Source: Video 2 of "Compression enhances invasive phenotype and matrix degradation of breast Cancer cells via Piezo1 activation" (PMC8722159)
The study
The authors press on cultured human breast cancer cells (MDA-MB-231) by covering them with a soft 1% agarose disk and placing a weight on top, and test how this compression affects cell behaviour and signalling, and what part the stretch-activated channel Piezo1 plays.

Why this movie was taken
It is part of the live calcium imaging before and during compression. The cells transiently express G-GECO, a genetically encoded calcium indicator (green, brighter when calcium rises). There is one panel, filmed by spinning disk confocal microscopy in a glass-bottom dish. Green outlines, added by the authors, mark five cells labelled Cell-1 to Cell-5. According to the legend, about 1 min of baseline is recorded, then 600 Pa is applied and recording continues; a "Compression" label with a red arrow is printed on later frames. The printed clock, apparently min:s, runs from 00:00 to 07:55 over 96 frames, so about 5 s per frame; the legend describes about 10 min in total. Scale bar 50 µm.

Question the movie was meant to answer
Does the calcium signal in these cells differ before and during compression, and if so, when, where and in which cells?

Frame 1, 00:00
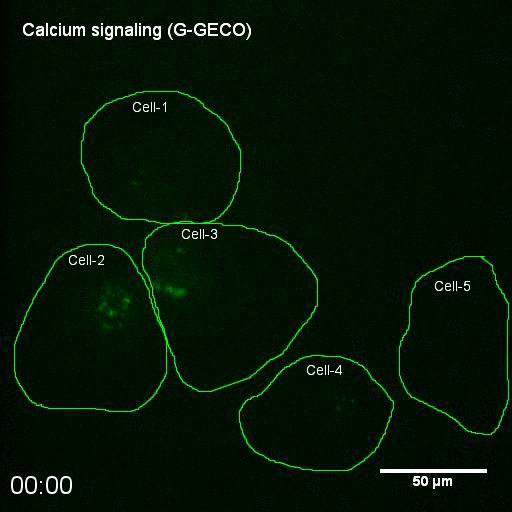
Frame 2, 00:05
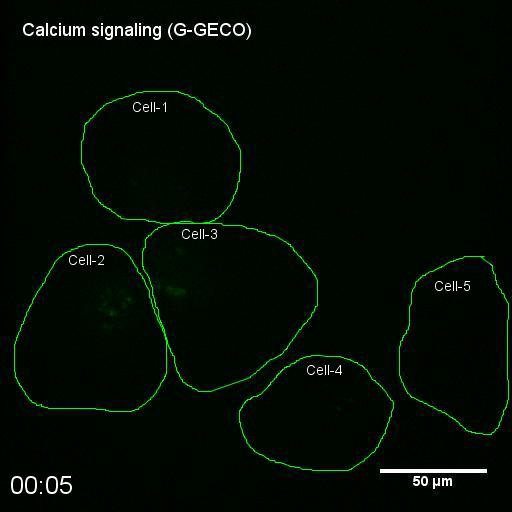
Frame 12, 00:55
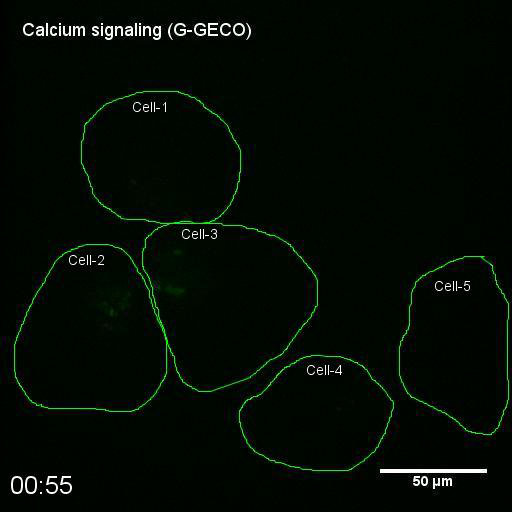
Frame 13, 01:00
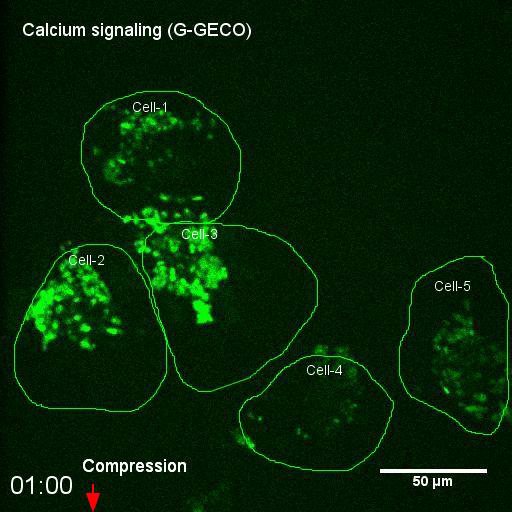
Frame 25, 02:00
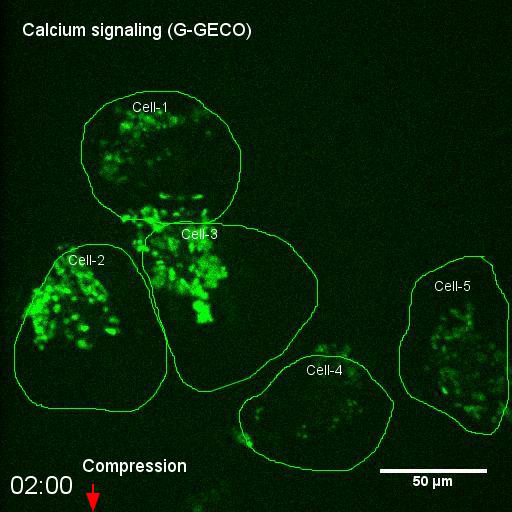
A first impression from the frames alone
The movie divides exactly into one 12-frame block and four 21-frame blocks, which suggests five separate recordings joined under a continuous clock. Seen: position, focus or brightness step only before frames 13, 34, 55 and 76, and arrangements are nearly constant within each block. 12 + 4 x 21 = 96, the exact file length. The legend says about 10 min but the clock ends at 07:55. Inference: each junction may hide a pause. If the missing time were shared equally among four junctions, each would be about half a minute. The first seconds of the response could then fall in a gap, and the apparent one-step onset would not measure response speed. Settling agarose would not be expected to keep such an exact period.

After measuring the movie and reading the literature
Calcium movie splits into five abrupt blocks
A movie shown as one continuous calcium recording of squeezed cancer cells breaks at four sudden jumps, seen in all five outlined cells, into one 12-frame and four 21-frame blocks, and its before-squeeze frames are mostly displayed dimmer, so it should not be used to judge how fast or how strongly the cells responded.

Two biological questions hang on this movie: how fast calcium rises when cells are pressed, and how much. The file's structure prevents a clean answer to either.

The tests that would settle the cause, original time stamps and focus records, cannot be run here. What can be counted is the break itself. Bright organelle-like spots stay nearly in place for long stretches and then rearrange within one frame. At frames 13, 34, 55 and 76 this happens in 5 of 5 cells, 20 of 20 cell-junctions, each below that cell's lowest correlation elsewhere. The closest margin is cell 4 at frame 76. The blocks are 12 and four times 21 frames. The observation is confirmed for this one movie, with one addition: frame 1 is displayed about 2.2 times brighter than frames 2-12, with the arrangement largely kept.

Repeated frames, changed gain among compressed blocks and a common sideways shift do not explain the jumps, though frame 76 includes a shift of about 1 px.

Joined fixed-length runs are my best inference, about 70%. At 5 s, 21 frames span exactly 0-100 s. The 7:55 clock against about 10 min suits pauses, but also a movie cut short. Refocusing in one run, or stepwise settling, remains possible; the paper's Fig 1b shows cells flattening from about 11.5 to 8.1 µm at 600 Pa. The suggested half-minute gaps are not supported: at 34 and 55, the one-step change exceeds 90 s of within-block change in 10 of 10 cell-junctions. Sharpness gave no clear proof of refocusing.

The Fluo-4 movie, 1 of 1 other movie, lacks the period. It has one rearrangement, at frame 43, clear in 3 of 4 cells; the fourth is obscured by the label. In both movies the brightness onset therefore coincides with a changed plane or shape. This does not make the calcium response false: at 400 Pa, EGTA, GsMTx4, Piezo1 knockdown, MβCD and caveolin-1 knockdown lack the large rise, and gadolinium leaves a small one. Whether those recordings have the same joins is unknown.

For readers of Video 2: the single-frame onset cannot measure speed. Against frames 2-12 the rise is 8-10 fold, against frame 1 it is 3.7-4.1 fold, in the 3 of 5 cells with measurable baseline; the latter is near the plotted 3.7, though some scaling may remain. Later steps in fixed outlines, such as +97% in cell 2 and -36% in cell 1 at frame 55, fall on a junction and are unsafe as calcium events.

I found no mention of this in the paper's text, Figs 1-4 or supplement text. It is a property of the recording, not biology, hence the low score.

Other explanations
1) One continuous acquisition with refocusing every 21 frames, about 18%. For: same field, non-rigid changes. Against: the first block is 12, so the cycle must restart at compression. Not testable without metadata.
2) Stepwise settling of agarose and weight, about 8%. For: the paper's Fig 1b shows cell height falling from about 11.5 to 8.1 µm at 600 Pa, so a fixed plane would cut the cells differently; slow drift is seen inside blocks; this could well explain the change at frame 13 itself. Against: exact 21-frame repeats, 3 of 3 later junctions.
3) Codec or display artefact, about 3% for junctions 13-76. Against: spot positions change, noise independent, gain constant among compressed blocks. It does fit the separate frame 1-2 step.
4) Coordinated organelle movement or calcium events, about 1%. Against: 5 of 5 cells change in one frame at equal intervals.

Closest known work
Nearest opened: PMC8722159, the source. Same movie; presents it as continuous. Left as new: the block structure, the frame 1-2 display step, and what they mean for reading the movie.
PMC8907972, passages opened: MDA-MB-231 under stacked agarose gels, 1-min time-lapse, stability and lateral drift checked, confocal shows flattening with load. Similar cells and loading; no calcium, no joined movie.
PMC10356793, passages opened: GenEPi Piezo1 reporter; 100-300 ms confocal frames begun over 10 s before the stimulus, and a perfect focus system in 60x imaging. Shows the timing control absent here; no joined movie.
PMC8322158, search result only: ratiometric calcium sensors lessen motion artefacts.

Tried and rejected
Duplicate frames or shared noise: none. Common stage jump: at most about 0.3 px at three junctions, but about 1 px at 76, so not wholly absent there. Display rescaling among compressed blocks: rejected; present at frame 1-2, and background and noise also rise from frame 1 to 13 (14.8 to 23-24; 2.72 to 3.89), so even the 4-fold rise may include some scaling. Nearest-spot matching: 5-8 px junction medians run into the 10-px limit and were not used for timing. Raw correlation in the Fluo-4 movie was lost in noise; 3-frame means recovered frame 43. Its empty background does not step at 43 (4.76 to 4.41), which argues against a display change there. Sharpness within cells did not give a consistent focus signature: it fell at 34, 55 and 76 (0.62 to 0.53, 0.57 to 0.49, 0.54 to 0.51) and rose within each block, which may partly reflect fading and noise, so refocusing is not proven. Literature searches found nothing on this dataset's joins.

